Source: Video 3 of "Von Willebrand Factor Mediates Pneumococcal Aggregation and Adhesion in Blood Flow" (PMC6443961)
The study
The authors test how Streptococcus pneumoniae interacts with von Willebrand factor, a blood clotting glycoprotein, and with the endothelium, using cultured human endothelial cells, flow chambers and infected zebrafish larvae.

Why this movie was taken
To look at bacteria in the vasculature of a living larva. Red fluorescent protein (RFP)-expressing serotype 35A pneumococci were injected into the heart chamber of a transgenic larva (TgCflk1:mcherryCAAX) whose endothelial cells carry a membrane-targeted red fluorescent protein. Vessel walls and bacteria are therefore both labelled red, and colour alone may not separate them. The movie is the merged-channel member of a set of three; Video 2 shows the endothelium. The grey image appears to be transmitted light (inferred from the frames). Single panel, confocal microscope, 20x objective; stated rate 4 frames per min, 12 frames in the file. The scale bar has no printed length. The exact body region, larval age and time after injection are not certain for this file.

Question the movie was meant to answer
Where are the injected bacteria relative to the blood vessels, and what, if anything, moves or changes over time?

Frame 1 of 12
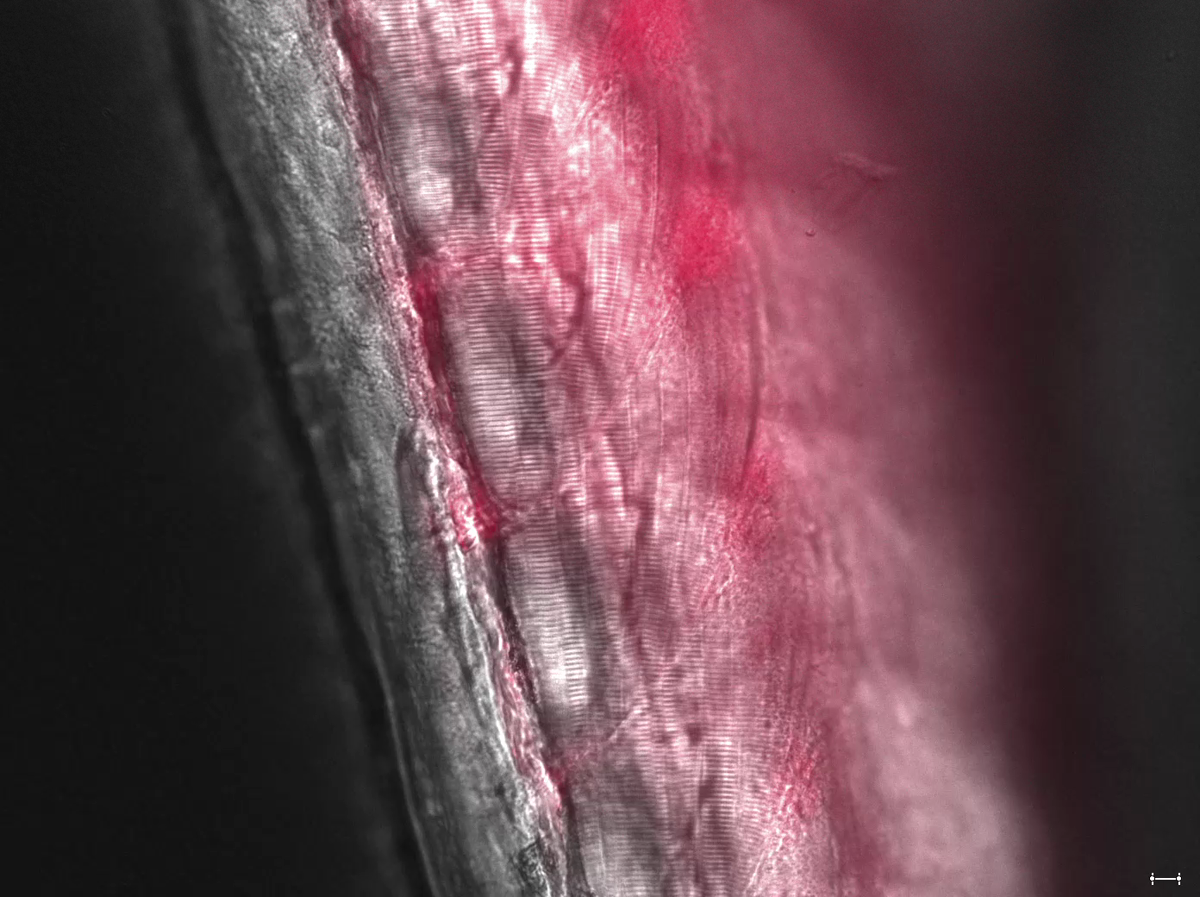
A living zebrafish larva's trunk is being used here to test where pneumococci go once they enter the circulation. Blood leaves the heart through the aorta, passes along intersegmental vessels between the muscle blocks and returns through veins, so bacteria injected into the heart chamber should be spread by flow. Pneumococci cannot swim; they can move with the blood, stick to endothelium or be taken up by phagocytes. The study asks whether von Willebrand factor, a multimeric glycoprotein that endothelium releases and that can anchor cells under shear, helps them attach.

At this moment the trunk muscle looks structurally intact: its fibres show regular sarcomere striations and are divided into segments by myosepta. A thin labelled tract follows the muscle margin beneath the unlabelled fin fold and thickens where myosepta meet it. This is probably the dorsal longitudinal vessel receiving intersegmental vessels, if this edge is dorsal. Deeper, roughly segmental patches may be vessels out of focus, while the diffuse signal toward the opposite flank probably includes yolk or tissue autofluorescence.

Endothelial membrane and bacteria share the label, so the dense patches could be vessel junctions, bacterial clusters or both. One still frame cannot show flow or adhesion.

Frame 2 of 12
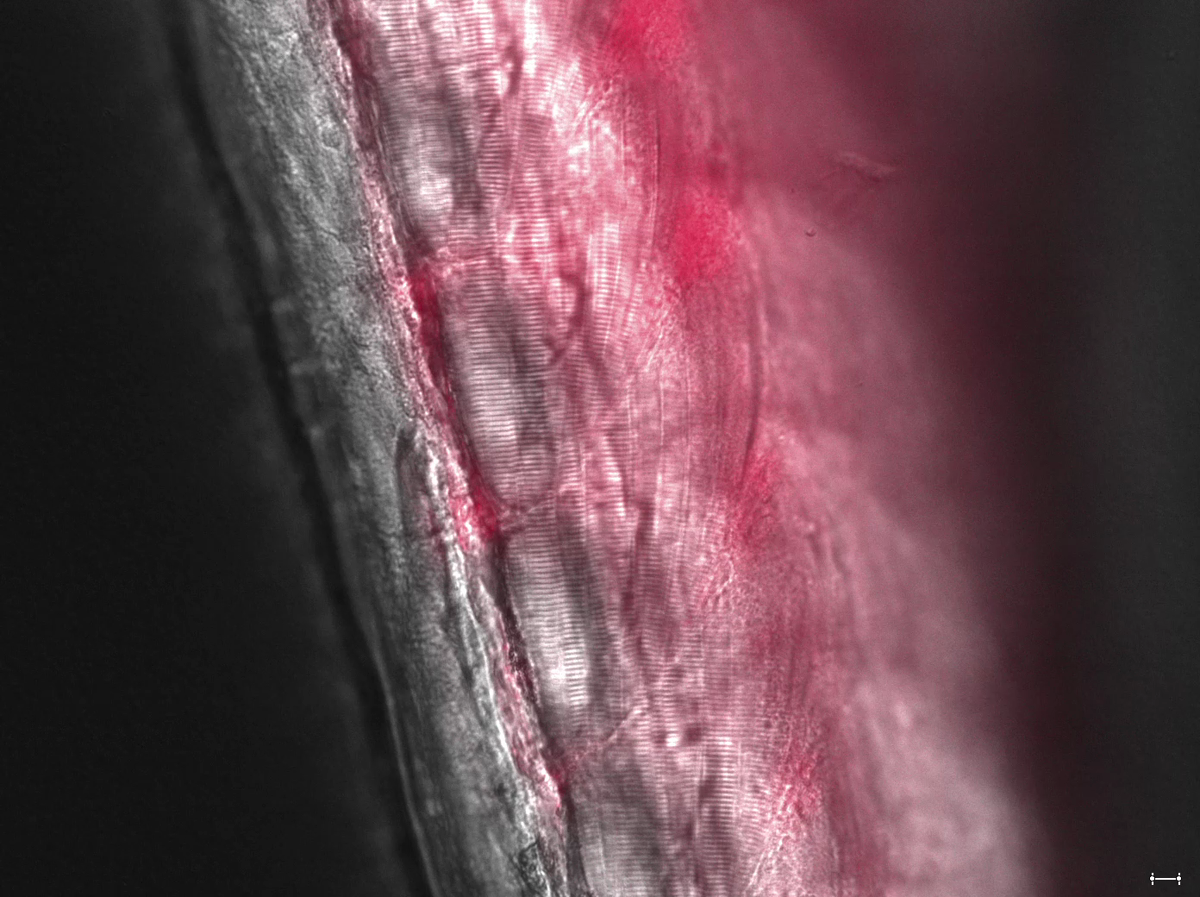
Blood is moving through these trunk vessels. Over this nominal 15-second interval bright and dark bodies change places along the marginal vessel and along the narrow channels that follow the myosepta, while the muscle beside them stays in register, its sarcomeres equally sharp. Focus drift or tissue movement would have altered the muscle too, so these are probably blood cells replaced by others between exposures. The bright body that now sits between two dark spots near the inner end of the oblique myoseptum lies in line with one of these channels and is best read the same way; it carries no distinct label.

One labelled body does arrive. A compact spot, about 2.5 micrometres across and absent before, appears at the junction above the middle one, toward the fin-fold side of the marginal vessel. Endothelium would not make such a spot in seconds, so a small cluster of pneumococci is a good candidate, although a labelled cell fragment is possible. The other labelled junctions and the deeper patches keep their outlines, as expected of vessel wall, and retained bacteria among them cannot be told apart. Nothing here reports von Willebrand factor.

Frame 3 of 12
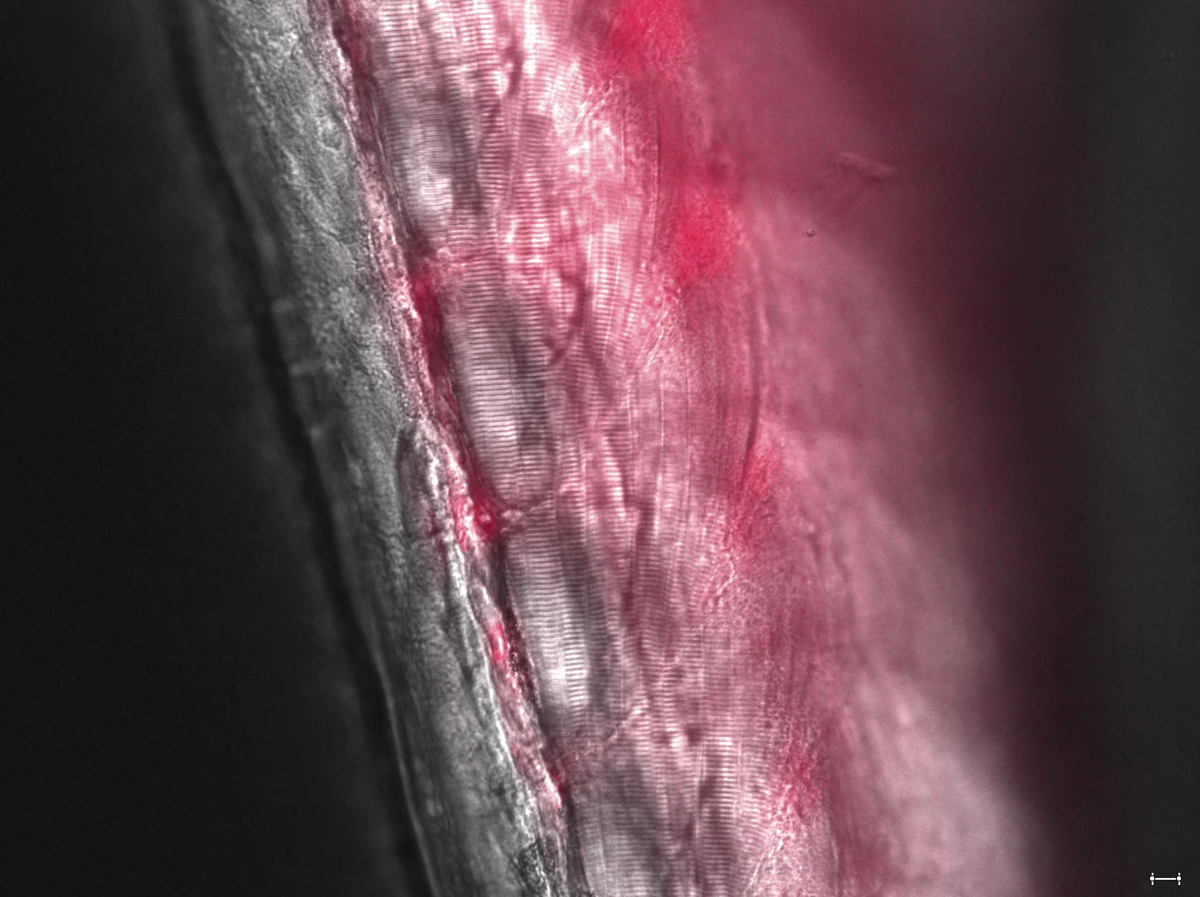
The marginal vessel now carries a large labelled body that was absent 15 seconds earlier. It lies lengthwise in the lumen between the middle and lower junctions and has two lobes, together about 14 micrometres long and 3.4 micrometres wide if each sarcomere is 1.9 micrometres, the resting length measured in living larvae (PMC3179478). That is far larger than a single coccus. Endothelium does not build a structure in seconds, and the adjacent muscle keeps its position and sharpness, so blood most likely delivered it: clustered pneumococci, or one or two cells carrying them. One sighting cannot tell passage from arrest at the wall.

The smaller labelled spot at the junction above the middle one has gone, so it was not firmly held there. The label at the middle junction is essentially unchanged. Near the oblique myoseptum the bright body has dimmed and sits slightly differently, while unlabelled bodies elsewhere in the marginal and intersegmental vessels have again been replaced. That fits continuing blood-cell traffic. The deeper labelled patches hold.

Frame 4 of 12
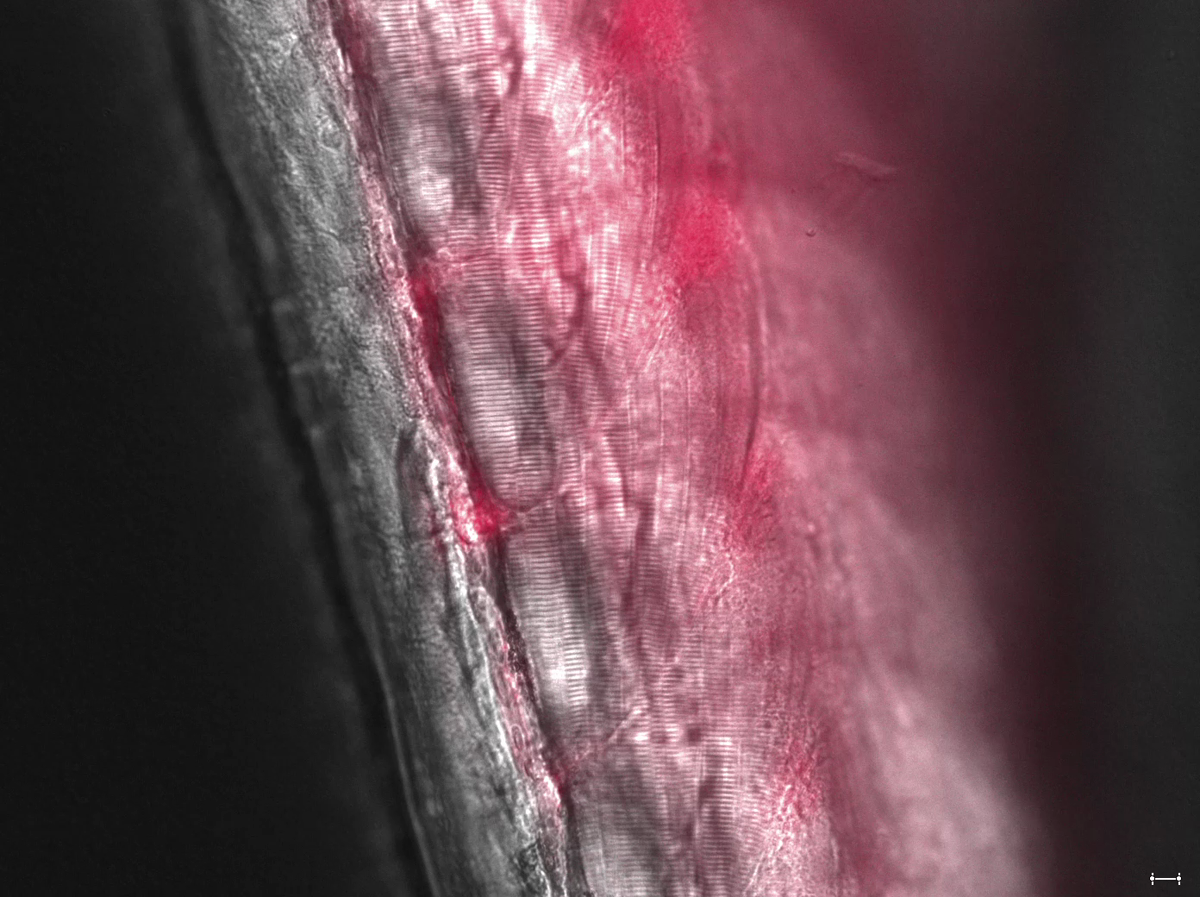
The two-lobed labelled body has left its stretch of the marginal vessel, so it was mobile or only briefly held. Labelled material has meanwhile arrived about 45 micrometres away at the middle myoseptal junction. There a compact body about 5 micrometres across lies in the marginal vessel, and a fainter extension reaches toward the cleft where the intersegmental vessel joins. The fixed wall label beside it keeps its shape, so the added signal is cargo and not a remodelled vessel. It may be the same body moved and broken up, or a separate arrival; no intermediate position shows a route, and the direction of flow cannot be read.

Unlabelled blood cells have also moved on. Near the oblique myoseptum the brightest body now lies about 12 micrometres closer to the marginal vessel, with the inner dark spot still in its place, and the other intersegmental channels have new contents. The muscle remains in register, which argues against a focus shift. The deeper labelled patches hold steady. Whether the material at the junction is sticking or passing is still open, and von Willebrand factor's role is untested.

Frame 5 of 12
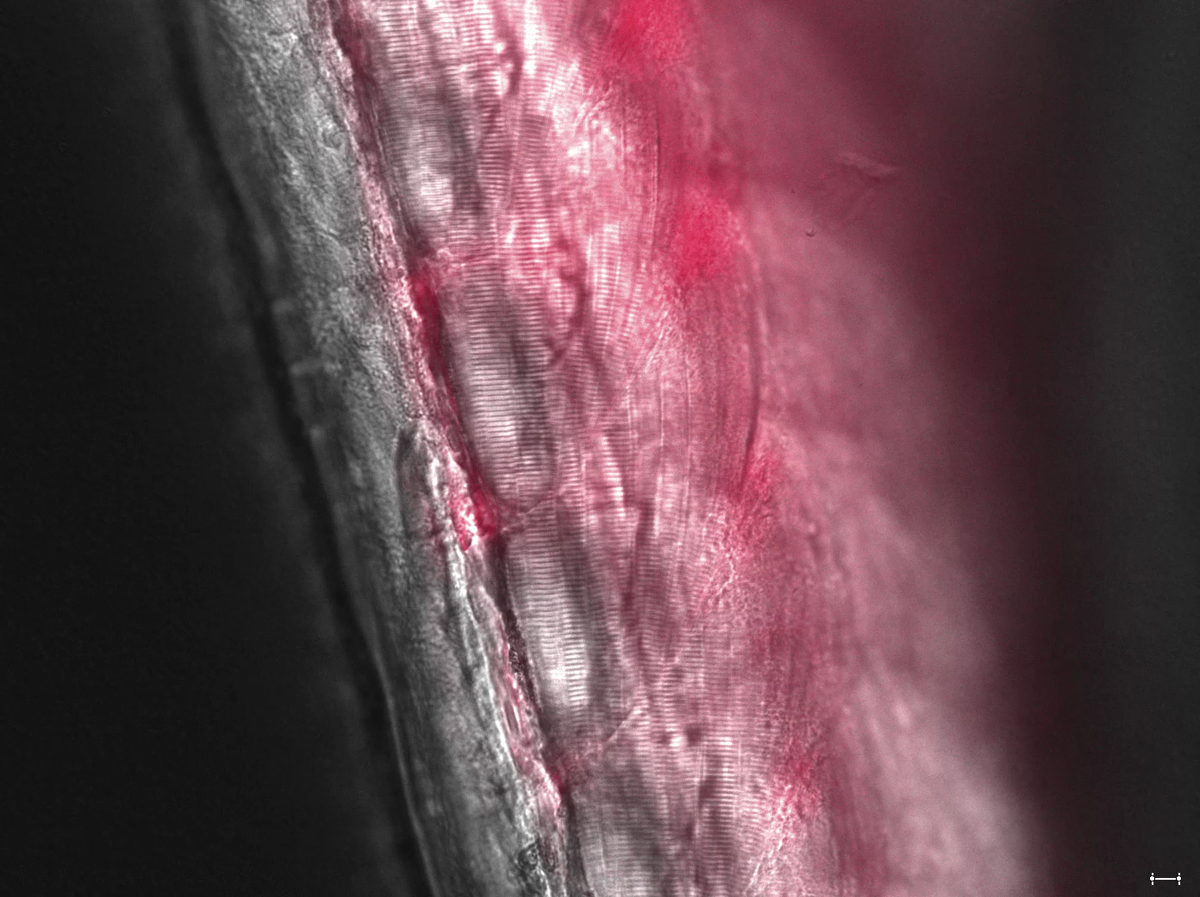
The labelled material that had gathered at the middle myoseptal junction has gone within one nominal 15-second interval. What remains is the label seen there at the start: dense streaks along the fin-fold side of the marginal vessel and a weaker rounded area facing the cleft. This returning pattern is probably fixed endothelium at a branch point, possibly with some retained bacteria, whereas the departed material was cargo that did not attach firmly. Blood flow is the likeliest reason for its loss. It weakens the idea of lodging here.

Unlabelled cells continue to be exchanged. Elongated bodies lie lengthwise in the lower marginal vessel, and near the oblique myoseptum the bright body is again between two dark spots, much as in frame 3. Since muscle on either side holds still, traffic through a small vessel explains this better than movement of the tissue.

A faint, diffuse labelled patch on the muscle side of the lower marginal vessel appears several micrometres closer to the lower junction than before. It is too weak to name from one step, but a slowly moving labelled cell is possible.

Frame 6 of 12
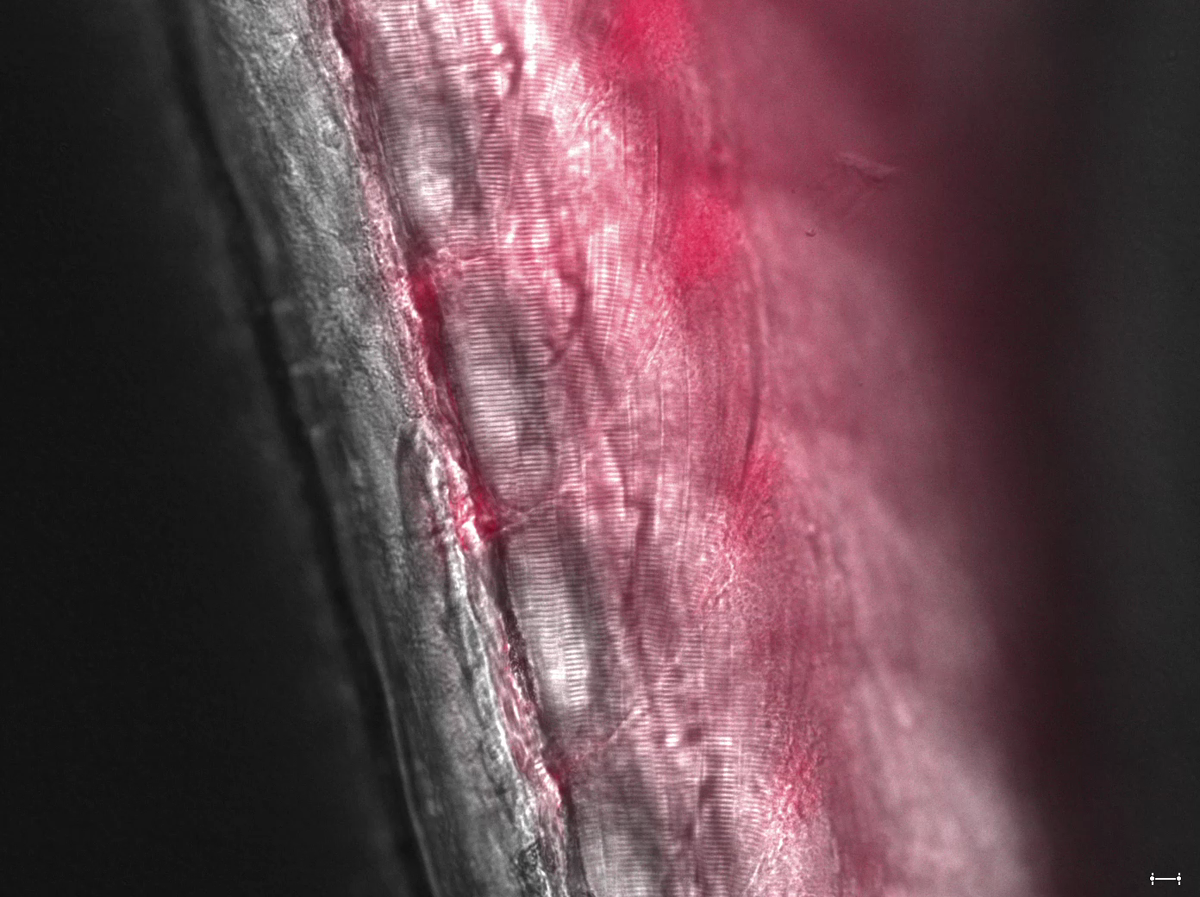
Blood cells keep passing through the trunk vessels while the labelled wall stays put. At the middle myoseptal junction the label has the same pattern as before; what differs is the arrangement of bright, refractile bodies lying over it, most simply blood cells in the lumen. The label therefore gives no sign of bacteria arriving or leaving here, and a wall flexing with each pulse is not needed to explain it.

Near the oblique myoseptum the bright body is sharper and slightly nearer the marginal vessel, and the dark spot on that side is fainter. Small adjustments like this fit cells in a narrow intersegmental channel, because the neighbouring sarcomeres do not shift. The lower marginal vessel again holds elongated, unlabelled bodies.

The faint labelled patch on the muscle side of this vessel has advanced about 3 micrometres further toward the lower junction. That is much slower than anything carried freely by blood, so if it is one body it is probably creeping along or just outside the wall, as a phagocyte might. The deeper labelled patches and the muscle hold.

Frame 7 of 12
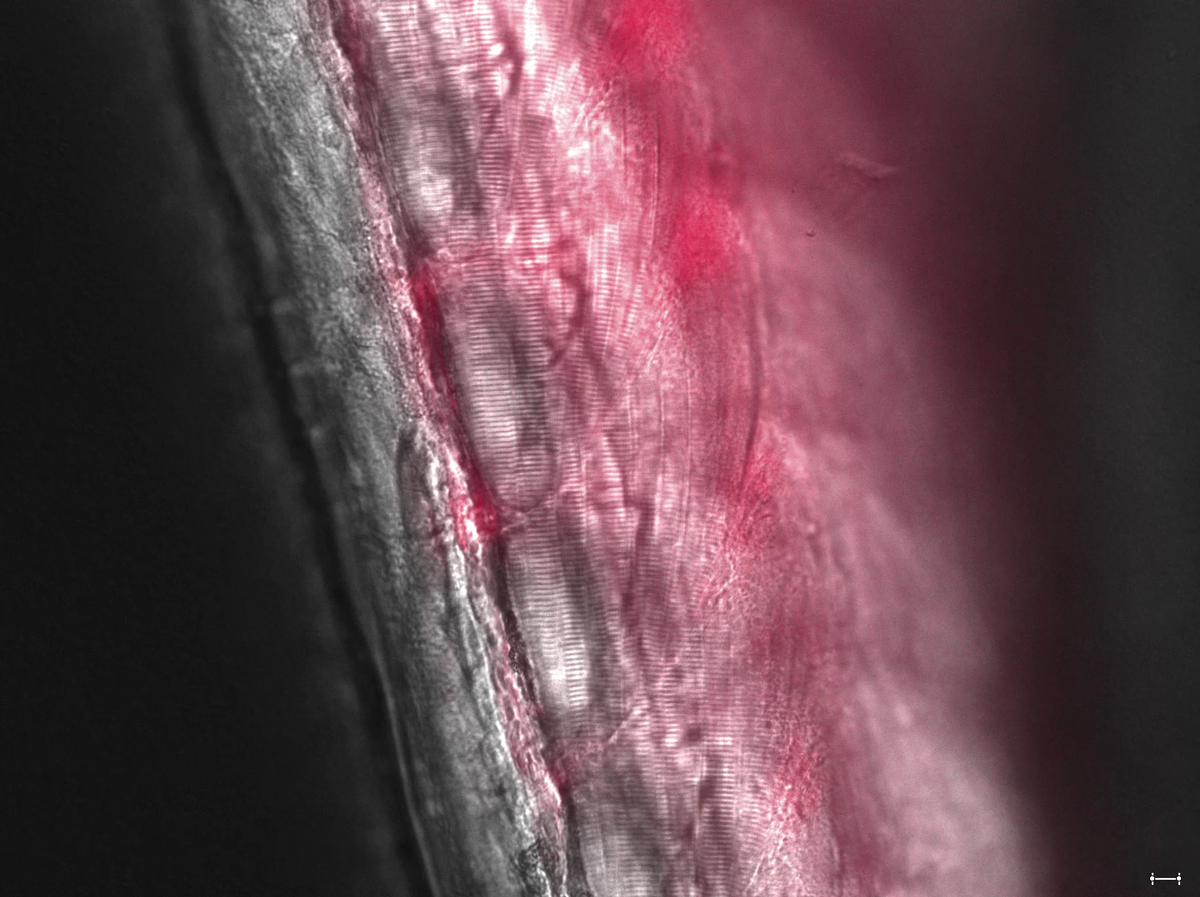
Circulation continues, although the most conspicuous site looks quiet over this interval. Near the oblique myoseptum the bright body and its remaining dark neighbour look almost as they did 15 seconds ago, so a cell may have paused there, or another has taken a similar position. The other intersegmental channels, including the one reaching the middle junction, again have different contents, while the muscle between them does not change. Exposures this far apart each catch only a sample of fast traffic, so two similar frames do not show that flow has stopped.

The label at the middle junction and in the deeper patches is unchanged, as fixed endothelium would be; retained pneumococci cannot be excluded. There is no measurable spread of label into the muscle or toward the opposite flank, so the frames give no evidence of bacteria leaving the vessels.

The faint labelled patch beside the lower marginal vessel has moved slightly again, by about 2 micrometres, in the same general direction. Its steady, slow progress fits a creeping cell better than a particle in the bloodstream.

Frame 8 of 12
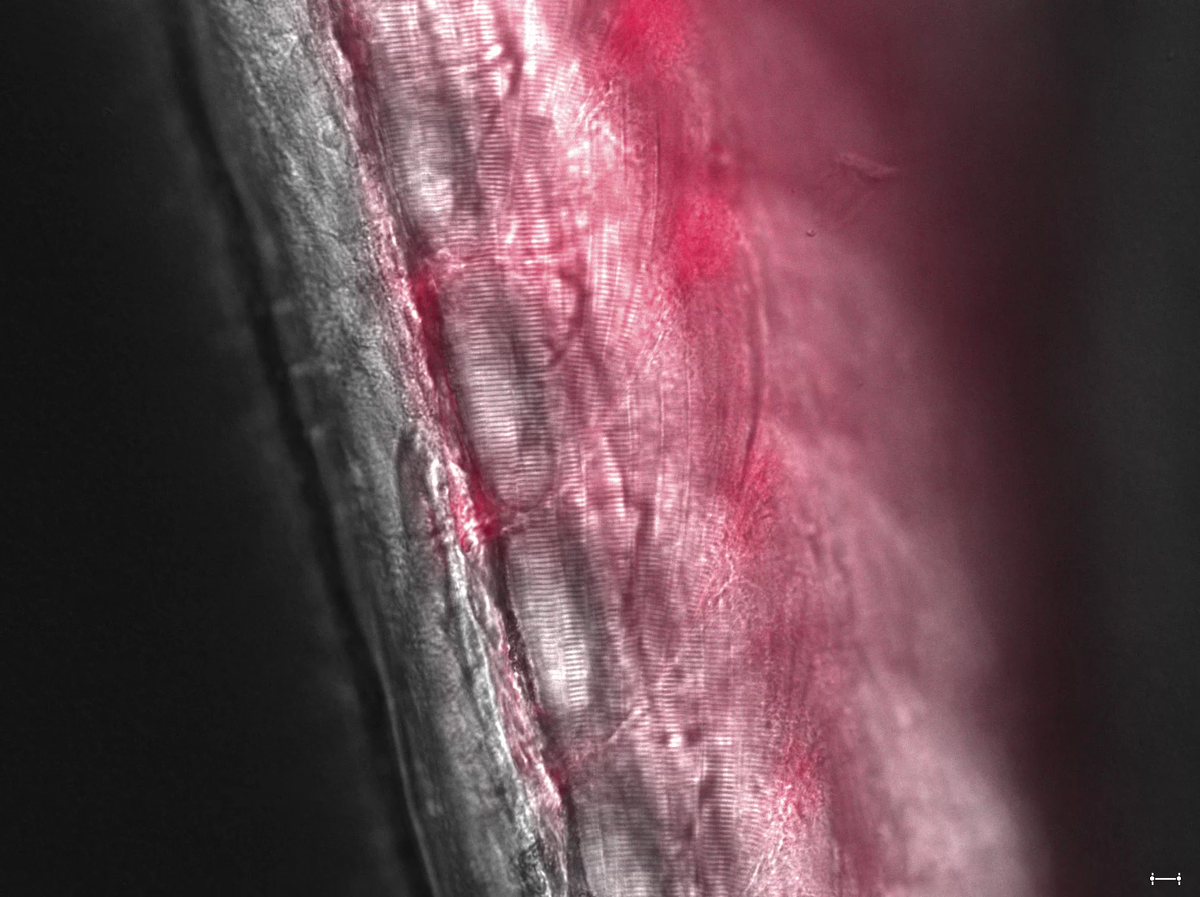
Blood cells have again been exchanged in the intersegmental vessels. The channel reaching the middle myoseptal junction changes markedly, the next one above it shows a bright body deeper along its course, and near the oblique myoseptum the bright body once more has a dark spot on each side. These sites do not change in step with one another, and the muscle around them stays in register and in focus. Independent cell traffic therefore accounts for the changes better than a shared shift in depth or a pulse moving the whole tissue.

At the middle junction the label keeps its usual form, with dense streaks along the fin-fold side of the marginal vessel and weaker signal toward the cleft. Only the refractile bodies over it have moved. No bacterial arrival or departure can be read there.

The faint labelled patch near the lower marginal vessel has gone about 3 micrometres further and now lies slightly apart from the vessel's inner edge, toward the muscle. It may be a phagocyte or another labelled cell, inside a branch or outside the wall; its contents cannot be identified.

